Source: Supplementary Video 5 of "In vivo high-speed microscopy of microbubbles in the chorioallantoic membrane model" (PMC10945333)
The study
The authors inject gas microbubbles (Definity, a clinical ultrasound contrast agent) into the circulation of living duck embryos grown outside the shell, apply one focused ultrasound pulse, and film vessels of the chorioallantoic membrane at high speed while recording acoustic emissions.

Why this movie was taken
It is one of several single-vessel examples covering different pressures and vessel sizes. It shows one vessel, 83 µm in diameter before sonication, containing flowing red blood cells. Exposure: 3 MPa peak negative pressure, about 1 MHz, a single 5 ms pulse. Transmitted-light brightfield, 40x water-immersion objective, no fluorescent marker; single panel. An activated microbubble, if visible, appears as a large circle with a dark rim; single oscillations are too fast to resolve. Recorded at 10,000 frames per second (0.1 ms apart, 2 µs shutter). The printed clock runs from -4.4 to +18.7 ms; zero appears to be about the start of the pulse. No scale bar.

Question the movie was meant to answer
What, if anything, happens to the vessel wall, the blood cells and their flow during and after the pulse, and where?

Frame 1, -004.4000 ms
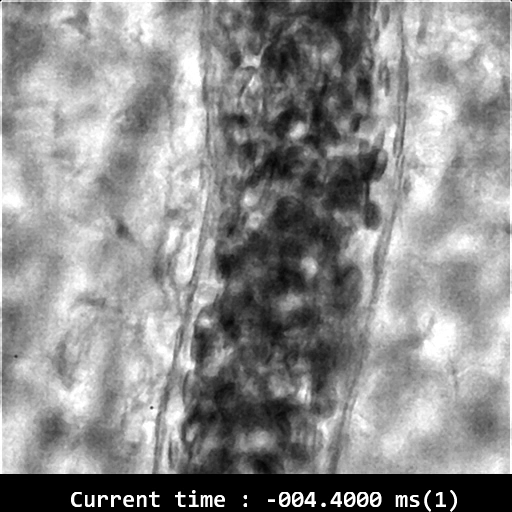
This vessel of the duck chorioallantoic membrane carries blood through the embryo's respiratory surface, where capillaries near the shell side exchange gas. Its endothelium, with whatever thin mural layer supports it, shows as a fine paired line along each side, set in soft, blurred mesenchyme. The lumen is packed with red cells, dark because haemoglobin absorbs light and the crowded cells scatter it. Bird red cells are nucleated, flattened ovals, and a few at the column's edge stand out individually as rounded or narrow profiles, probably the same kind of cell seen at different angles.

Between the cell column and the wall lies a paler, cell-poor plasma layer, as expected when flowing red cells migrate toward the vessel axis. One frame cannot show flow speed or direction, or whether this is an arteriole or a venule.

The wall is continuous on both sides, with no bulge, inward pull or blood outside it. No dark-rimmed activated bubble is visible; resting Definity bubbles, typically a few micrometres or less, could be hidden among the cells. The pulse, still 4.4 ms away, will test whether bubbles driven at 3 MPa expand or collapse strongly enough to displace blood, strain the endothelium or breach it.

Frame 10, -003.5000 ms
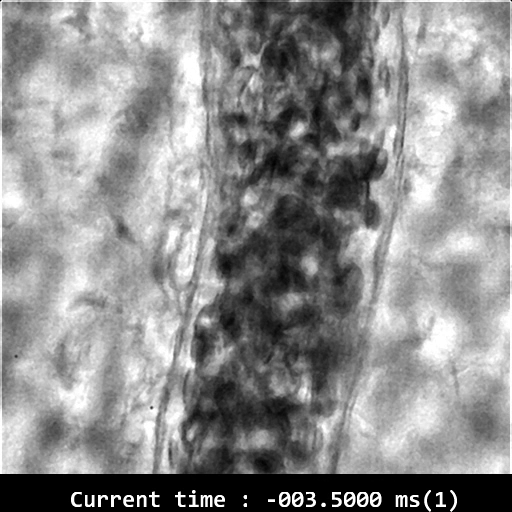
The blood stays almost still over this 0.9 ms, before the pulse. The same red cells, including the ones protruding into the plasma layer on one side, keep their places relative to their neighbours and to the wall. Taking the vessel's 83 µm width as a scale, the cells in focus shifted by less than about 1 µm, which puts their speed below roughly 1 mm/s. That fits slow flow but does not show that flow has stopped, because the interval is far too short. It is also well under one hundredth of an embryonic heartbeat, which lasts a few hundred milliseconds in birds of similar age, so the pulse of the circulation should be effectively frozen.

The endothelial lines hold their course, and no activated bubble has appeared. This gives a useful baseline: any cell jump or wall movement of several micrometres within a millisecond would be much faster than the resting motion seen here.

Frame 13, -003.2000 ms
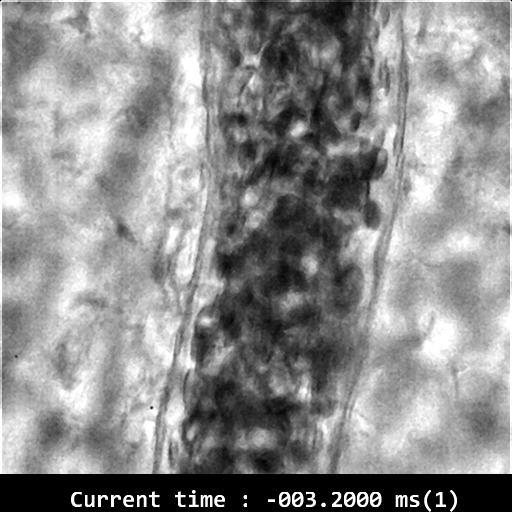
The vessel is still at rest before the pulse, and nothing visibly changed over this 0.3 ms. The red cells bulging into the plasma layer keep their outlines and their distance from the endothelium, and the paired wall lines hold their course. Small differences in overall brightness affect the tissue as well as the blood, so they do not indicate a change in haemoglobin or cell packing.

So short an interval adds little about flow: at 1 mm/s a cell would travel only about 0.3 µm, close to what can be resolved here. It does show that neither wall nor cells jitter noticeably from frame to frame, which strengthens the baseline for judging a sudden displacement. No activated bubble is visible, as expected without ultrasound to drive one.

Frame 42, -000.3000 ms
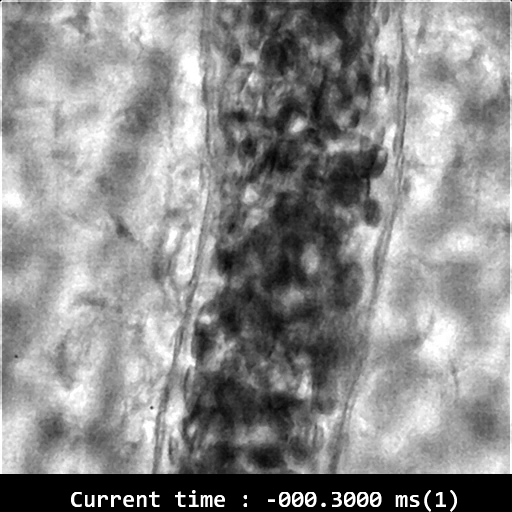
Blood is flowing slowly through the vessel, and after 2.9 ms the drift is large enough to see. The red cells in the column advance along the vessel axis by roughly 1.4-1.7 µm, using the 83 µm width as a scale, while the endothelial lines and surrounding mesenchyme stay put. This means the cells are moving within the lumen, rather than the whole membrane shifting. The speed is about 0.5-0.6 mm/s, consistent with the earlier limit of 1 mm/s.

The drift runs from the smaller toward the larger of the two cells protruding into the plasma layer, which defines upstream and downstream here. The packed column mostly keeps its pattern of gaps, so its cells travel together with little rearrangement. Cells beside the wall on the opposite side advance only about 1 µm, as expected if drag from the endothelium slows the outer layers.

The wall is intact, and no activated bubble is visible just before the pulse. Resting flow alone would carry cells only about 3 µm during the coming 5 ms exposure.

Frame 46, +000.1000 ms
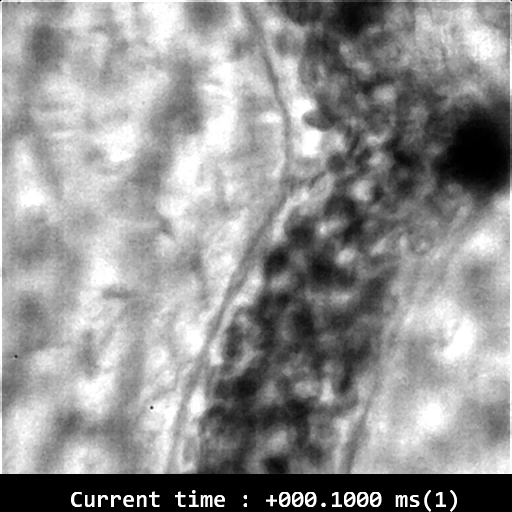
The driven gas is now forcing the vessel sideways. By clock zero a dense dark body roughly 40 µm across, almost certainly an activated bubble or merged cluster, fills the place where the red cells protruded into plasma, with most of it already past the wall's resting line. Over the next 0.1 ms it shrinks to about 35 µm and moves outward another 17 µm or so (roughly 0.2 m/s). The opposite endothelium bends inward toward it by about 34 µm, mostly in the first 0.1 ms, and nearby mesenchyme follows by about a third of that.

Since both sides shift the same way, simple expansion is a poor fit. Acoustic radiation force probably pushes the bubble, as it can push bubbles out through the walls of brain microvessels (PMC11798480), while viscous blood and attached tissue are dragged behind. The gas also displaces blood: upstream cells jump about 4 µm away from the site in the first 0.1 ms, against their resting flow, then start back. Cells near the bubble crowd toward it, opening a cell-poor pocket beside the bent far wall.

The far endothelium remains continuous, but the near wall cannot be traced around the bubble. The bubble may be stretching it as a pouch or already have passed through; the outward position alone does not prove rupture.

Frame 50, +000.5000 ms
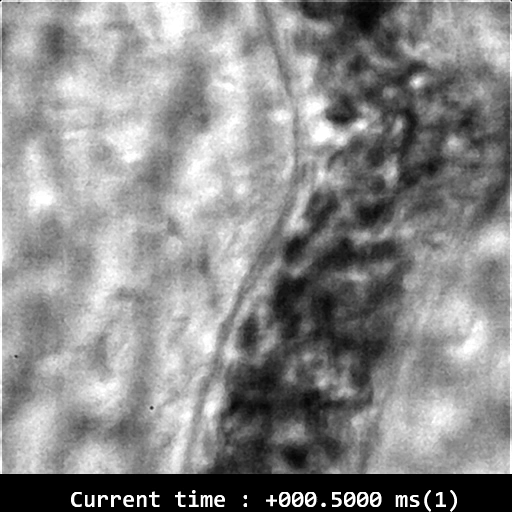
The bubble keeps driving away from the lumen, but more slowly, and disappears by the end of this interval. Its trailing edge advances about 16 µm between +0.1 and +0.4 ms, an average near 0.05 m/s, a third or less of its earlier speed. At +0.5 ms it is gone, although some 15 µm of it was still in view one frame earlier. At its recent pace it should not have left the view that fast, so it probably shrank sharply, collapsed or broke up.

The far endothelium moves about 5-6 µm more at its bend, peaks at +0.4 ms and has just begun to return. Farther upstream the same wall shifts about 7 µm, and the mesenchyme behind it about 5 µm, so the kink broadens. The local pull is probably spreading through the elastic tissue, although radiation force acting directly on the tissue could contribute.

Upstream red cells are now drawn toward the site, reaching about 20-30 mm/s by +0.5 ms. Those near the far wall move faster than that endothelium, widening the cell-poor pocket, while the column beside the bubble's path draws into streaks. Blurred, cell-like texture reaches well beyond the near wall's original line. That could be blood in a stretched pouch or leaking through a breach; no wall edge there is clear enough to decide. The far wall remains continuous.

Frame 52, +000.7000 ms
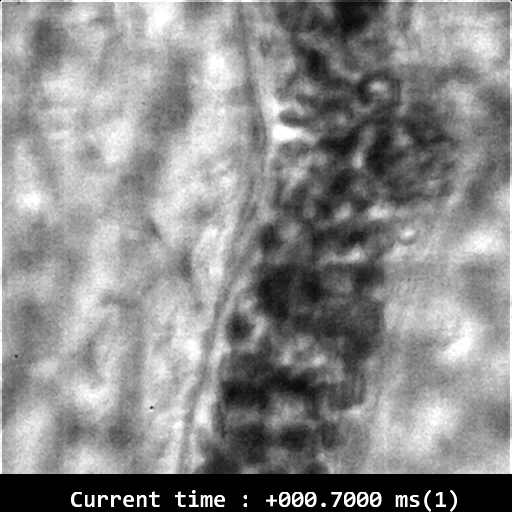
The vessel has reversed direction and is springing back, so whatever was pulling it has largely let go. The far endothelium recoils by about 15-17 µm at its bend, slightly more in the first 0.1 ms than the second. It moves only a few micrometres well upstream, so the kink flattens. Mesenchyme on both sides moves back too, as expected of stretched elastic tissue unloading.

If clock zero marks pulse onset, ultrasound is still on. Sustained radiation force acting directly on tissue therefore becomes a weaker explanation; more likely the bubble collapsed, fragmented or lost its grip.

Blood now rushes along the vessel toward the site from both ends. Upstream cells advance about 7 µm in 0.2 ms (roughly 35 mm/s), while downstream cells have turned around and run against the resting flow at about 20 mm/s. Such convergence fits blood refilling the space the gas had held. Cells also return sideways by roughly 15-20 µm, about as fast as the wall. A dark-rimmed ring travelling back with them may be a remnant bubble, or a cell seen face-on.

Cell-like texture still protrudes beyond the near wall's original line but has retracted. That fits a recoiling pouch, or leaked blood carried by tissue; rupture remains undecided.

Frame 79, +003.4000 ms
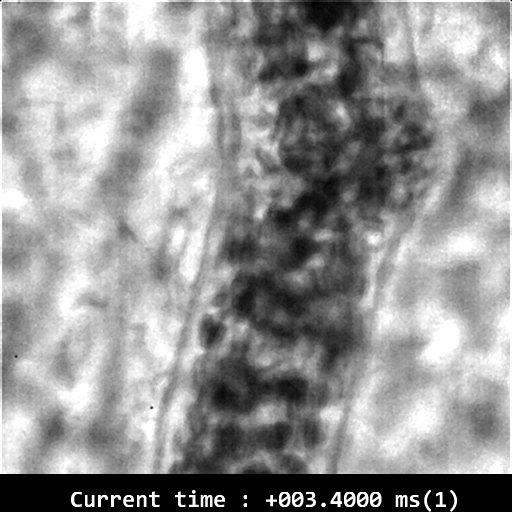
Blood runs backward through the vessel while its wall finishes recoiling, although the 5 ms pulse should still be on. Downstream red cells travel about 20 µm toward the bubble site against their resting direction, at up to some 26 mm/s near +0.9 ms, slowing to about 10 mm/s by +1.6 and below 1 mm/s by +2.8. Upstream cells keep coming in until about +1.2 ms, then also turn back at up to 4 mm/s and nearly stop by +2.7. Refilling of the emptied space followed by elastic recoil of the stretched vessel could drive this. Marginal cells tumble on the way, and others gather into a rounded clump.

The far endothelium retreats about another 12 µm, roughly half of it by +1.2 ms, and settles by about +2.2 to +2.5 ms without clear rebound. That suggests viscous damping by blood and mesenchyme, and that no bubble still loads the vessel strongly. None is recognisable.

The near wall does not fully recover. Its line is visible again on either side of the bubble's exit path, curving outward on the upstream side into a pale rim around red cells, roughly 15-20 µm beyond the expected course. This favours a stretched pouch over free bleeding, but a breach or contained leak remains possible. The far wall's paired lines stay spread at the old bend, perhaps from buckling, partial detachment or altered focus.

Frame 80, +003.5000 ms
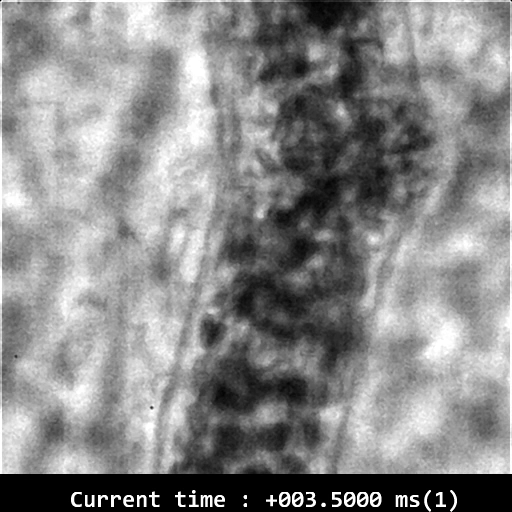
The vessel stays settled over this 0.1 ms, with no visible change in wall or blood beyond flicker. The near wall keeps its outward curve around the red cells, the far endothelium holds its spread paired lines, and the cell clump and its gaps stay in place. The slight dimming affects tissue and blood alike, so it does not indicate bleeding or a change in haemoglobin.

A shift of about 1 µm would be noticeable, so motion faster than roughly 10 mm/s is unlikely in the parts that are in focus. That argues against a fresh bubble push or a fast jet of blood through the wall, although the pulse should still be on. It cannot exclude slow seepage or small bubbles hidden among the cells. The pouch-like bulge is therefore not springing back on this timescale; stretched wall, slowly relaxing mesenchyme or the cells packed inside could be holding it out.

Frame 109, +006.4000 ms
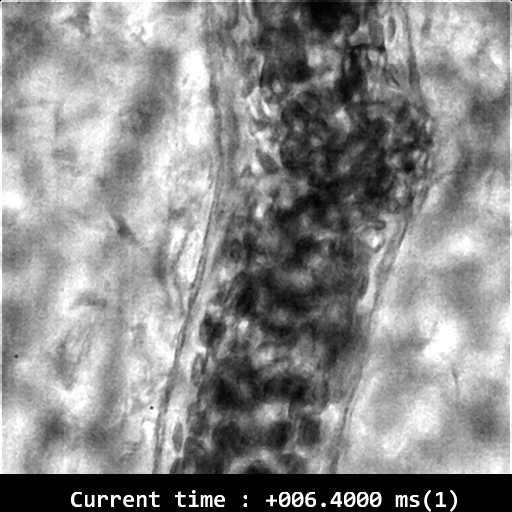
The pulse ends between +4.9 and +5.0 ms, and flow direction recovers at only one end of the vessel. Cell edges and wall lines sharpen abruptly across blood and mesenchyme together, as expected if ultrasound-driven vibration and refractive-index waves had been blurring the image. Wall and mesenchyme had crept somewhat under 1 µm in the bubble's direction late in the pulse and slip back about 1 µm by +6.4 ms, which fits a weak direct push by the sound field being released.

Upstream red cells drift back slightly until the pulse ends, then turn and advance toward the bulge at about 0.4-0.5 mm/s, close to their resting speed. Downstream cells keep drifting backward by about 1.5 µm in all and have almost stalled by +6.4 ms. Red cells at the margins look intact.

The larger deformation needs no continuing force. The far endothelium keeps its doubled lines, making blur an unlikely cause, and the near side stays bulged around packed red cells. Its wall is clear on either side, but is not traceable across roughly 30 µm, about the bubble's size. The cells end at a fairly sharp border and none clearly enters the mesenchyme, leaving a stretched pouch or a breach plugged by cells.

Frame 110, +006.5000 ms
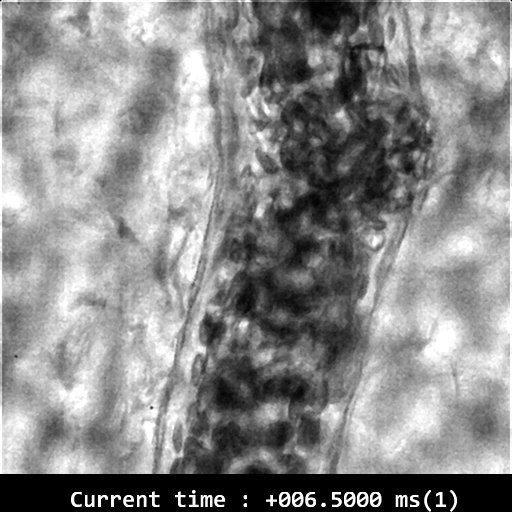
The vessel shows no visible movement over this 0.1 ms. The far endothelium keeps its doubled lines at the old bend, the near side stays bulged around the same packed red cells, and the cells along both margins hold their places. The small changes in shading and fine texture affect the mesenchyme as well as the blood, with no matching displacement, so they look like flicker rather than tissue relaxing or blood spreading.

With the pulse apparently over by about 1.5 ms, this stillness argues against a continuing fast recoil or a jet through the unresolved stretch of near wall, either of which should shift edges by a micrometre or more. It says nothing new about flow: even at the pre-pulse speed, cells would travel only a few hundredths of a micrometre. Slow seepage, and the choice between a stretched pouch and a plugged breach, remain open.

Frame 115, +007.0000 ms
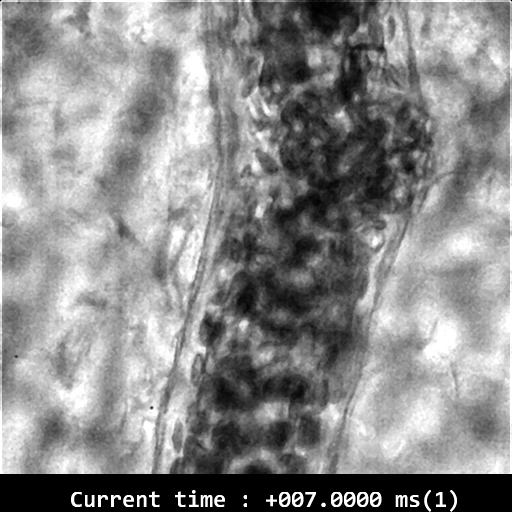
The vessel holds its new shape over this 0.5 ms, with no displacement of wall, cells or mesenchyme beyond flicker between frames. The red cells packed into the near-side bulge keep their arrangement and their border with the tissue, and the far endothelium keeps its doubled lines. Edges shift by less than about 1 µm, so motion faster than roughly 2 mm/s is unlikely in the parts in focus. That makes a fast blood jet through the unresolved stretch of near wall less likely, but it cannot rule out slow seepage: at the pre-pulse speed, cells would move only 0.2-0.3 µm.

Upstream of the bulge, the near endothelium remains traceable as a paired line, with a strip of plasma still separating it from red cells in places. Visible lasting deformation is therefore concentrated around the bubble's path, although this view cannot reveal small gaps between endothelial cells elsewhere.

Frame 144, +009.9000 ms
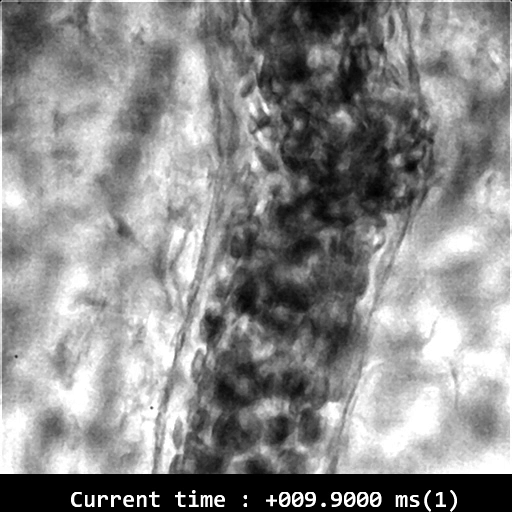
Blood is flowing into the bubble site from upstream but hardly leaving it downstream. Over these 2.9 ms the upstream red cells advance about 1.3 µm toward the bulge (near 0.45 mm/s, close to their resting speed), while cells on the downstream side stay within about 0.1 µm of their places, against about 1.5 µm expected before the pulse. The cells packed in the outer bulge do not move. Unless flow passes at another depth, the incoming blood must be compacting, stretching the vessel or leaking; this view cannot say which.

The vessel keeps its new shape in the image plane, but it and its surroundings probably settle slowly along the viewing axis. Upstream red cells gain clear pale outlines, small cells beside the far wall become distinct, and a fine strand running from the near wall into the mesenchyme fades. Such a depth shift fits viscoelastic tissue relaxing after the pulse, although membrane or stage drift could do the same.

The bulge neither empties nor spreads into the mesenchyme, and the far endothelium stays doubled at its bend. The unresolved near wall could still be a stretched pouch or a plugged breach.

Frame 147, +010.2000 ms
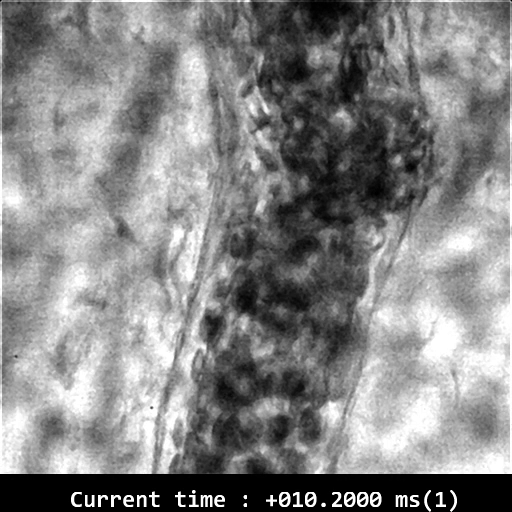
The vessel holds its deformed shape over this 0.3 ms, with no movement of wall, cells or mesenchyme beyond frame-to-frame flicker. The slightly dimmer, grainier final image affects tissue and blood alike, so it does not indicate bleeding or haemoglobin loss. No further settling in depth stands out either, which fits the slow drift suspected over the previous 2.9 ms.

Upstream of the bulge, the far endothelium remains a continuous paired line, and slender red cells beside it keep their outlines within a plasma layer. In the bulge, by contrast, red cells still fill the space up to the tissue border. The blood's normal layering therefore appears to be lost mainly where the bubble pushed outward.

At the upstream flow speed, cells would move only about 0.1-0.2 µm in this time, so their apparent stillness does not mean that inflow has stopped. It also cannot distinguish a stretched pouch from a plugged breach.

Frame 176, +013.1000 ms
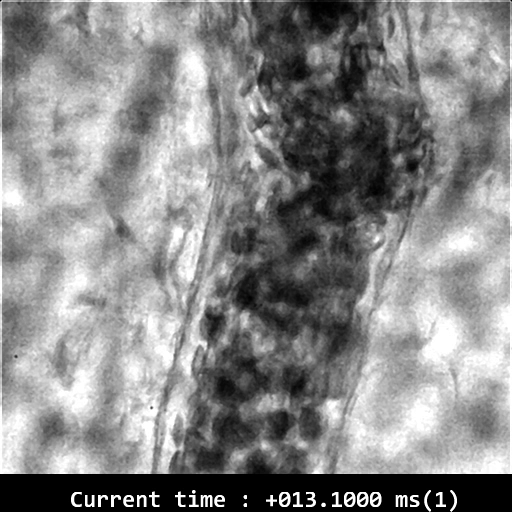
Upstream red cells keep flowing toward the bulge in their resting direction, and a weak outflow now resumes beyond it. The marginal cells beside the upstream far endothelium and the row of rounded cells farthest from the bulge shift together toward it by roughly 1-2 µm, while wall and mesenchyme stay put. That is about 0.6 mm/s in the column, as fast as before the pulse. On the downstream side, cells move away from the bulge by only about 0.4 µm, or 0.1-0.2 mm/s, well below their resting 0.5 mm/s.

Inner cells at the bulge advance about 0.9 µm, but those packed along its outer border scarcely move, and that border does not advance. Flow therefore seems to pass the trapped cells on the lumen side and weaken across the site. Blood may be passing at another depth, compacting or stretching the vessel; a leak through the unresolved near wall is possible, but no cells are seen spreading into the mesenchyme. The far endothelium stays doubled and continuous, so the deformation outlasts the pulse by about 8 ms.

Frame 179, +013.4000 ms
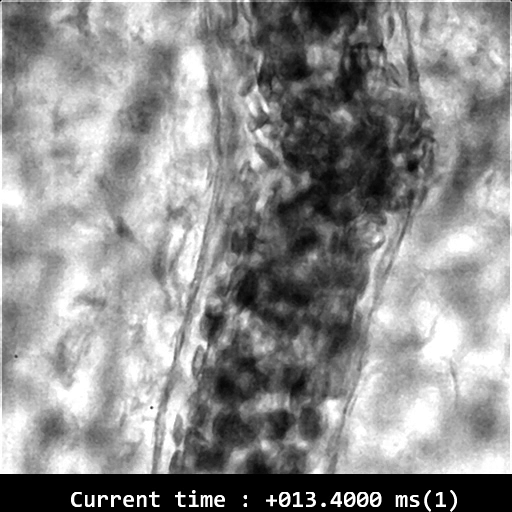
The vessel keeps its deformed shape over this 0.3 ms, with no movement of wall, cells or mesenchyme beyond flicker. At the inflow speed seen over the previous 2.9 ms, upstream red cells would travel only about 0.2 µm, so this interval cannot test the weak outflow or separate a stretched pouch from a plugged breach. Edges shift by less than about 1 µm, which argues only against motion faster than roughly 3 mm/s.

In the mesenchyme beside the far wall, a small dark body with thin processes, probably a stromal cell, stays in place, and its strand still runs toward the vessel. This tissue was dragged during the push, yet no tear is visible in it here. At the lower edge of the bulge, a ringed body about 13-15 µm across also holds its place and size. It lacks the heavy dark rim expected of gas, so it is more likely a red cell seen face-on than a remnant bubble.

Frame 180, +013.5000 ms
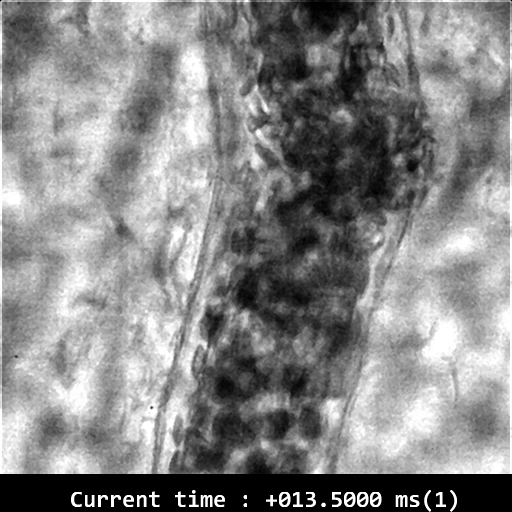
The vessel stays at rest in its deformed shape, with no movement of wall, blood or mesenchyme over this 0.1 ms. The final image is grainier and a little dimmer across tissue and blood alike, so it does not signal bleeding or haemoglobin loss. Even at the recent creep of a few tenths of a millimetre per second, red cells would move only a few hundredths of a micrometre, so flow direction cannot be judged.

Beside the bulge, toward the row of rounded red cells, the near endothelium keeps its paired line, with plasma still separating it from cells in places. A thin fibre-like strand in the mesenchyme nearby also holds its position and curve. Wall and matrix here show no fresh strain or visible tear, but the unresolved stretch at the bulge could still be a stretched pouch or a plugged breach.

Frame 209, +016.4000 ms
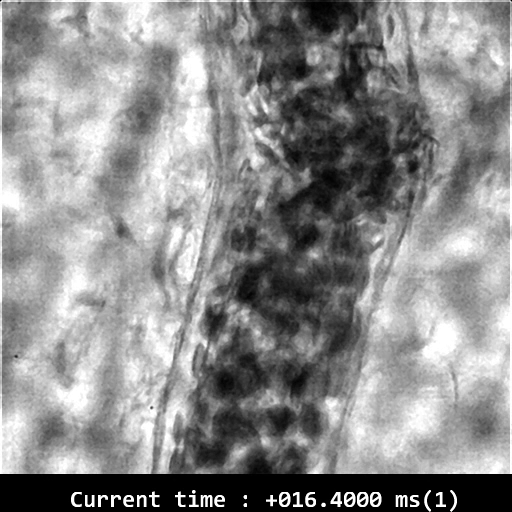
Red cells keep arriving at the bulge from upstream faster than they leave it downstream. The row of rounded cells and slender cells beside the upstream far endothelium advance gradually by about 1-2 µm in 2.9 ms, roughly 0.5 mm/s, while the wall and mesenchyme hold their places. This steady, shared drift suggests slow, pressure-driven flow rather than leftover recoil, which should fade. Cells beyond the bulge move on by only about 0.5 µm, or 0.2 mm/s.

Inner cells at the bulge advance at about 0.3 mm/s, while those packed along its outer border do not move. Arriving blood could pass at another depth, compact or stretch the vessel; a leak is possible, but no cells spread into the mesenchyme.

The near endothelium is now sharper and traceable farther along the bulge's outer side, ending in a hooked, forked line beside the cells. A slight focus change probably contributes. The hook could be a fold in a stretched pouch or the edge of a tear, so wall continuity remains undecided, but the untraceable stretch looks shorter than before.

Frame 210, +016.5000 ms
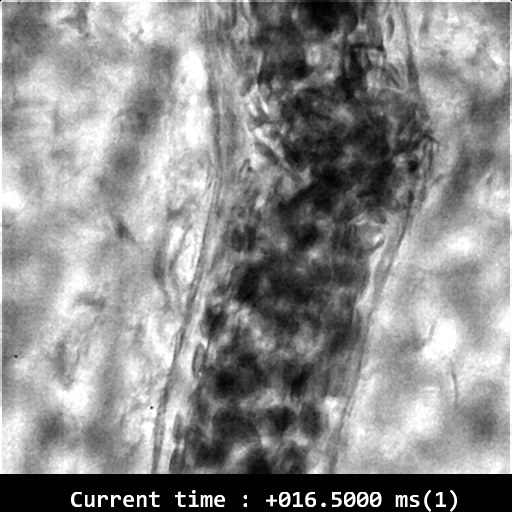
The vessel stays at rest in its deformed shape over this 0.1 ms, with no movement of wall, blood or mesenchyme beyond flicker. Even at the recent creep of roughly 0.5 mm/s, red cells would advance only about 0.05 µm, so their stillness here does not contradict slow flow toward the bulge.

The hooked, forked end of the near endothelium keeps its shape and position in both frames, so it is probably a real structure rather than a momentary image fluctuation. That still does not separate a fold in a stretched pouch from the edge of a tear. Beside the far endothelium, away from the bulge, slender red cells keep sharp, closed outlines within the plasma layer, and the paired wall line remains continuous. These cells show no visible bursting, though small membrane pores or gaps between endothelial cells would not be resolved.

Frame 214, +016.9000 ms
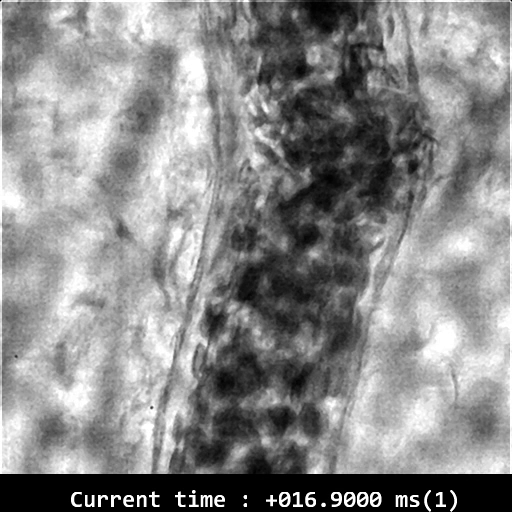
The vessel keeps its deformed shape over this 0.4 ms, and neither the blood, the wall nor the mesenchyme moves beyond flicker. At the recent creep of about 0.5 mm/s, red cells would advance only 0.2 µm, so slow flow toward the bulge could continue unseen. Edges shift by less than about 1 µm, which excludes only motion faster than roughly 2-3 mm/s in the parts in focus.

Just beyond the bulge, a narrow plasma cleft still separates the near endothelium from the red cells, and its width does not change. Blood in the bulge is therefore not visibly spreading along the inside of this wall or pressing the cleft closed. Farther on, red cells beside the same wall form faint parallel streaks, probably flattened cells stacked edge-on, and they hold their arrangement. The hooked end of the near endothelium also persists, leaving stretched pouch versus plugged breach unresolved.

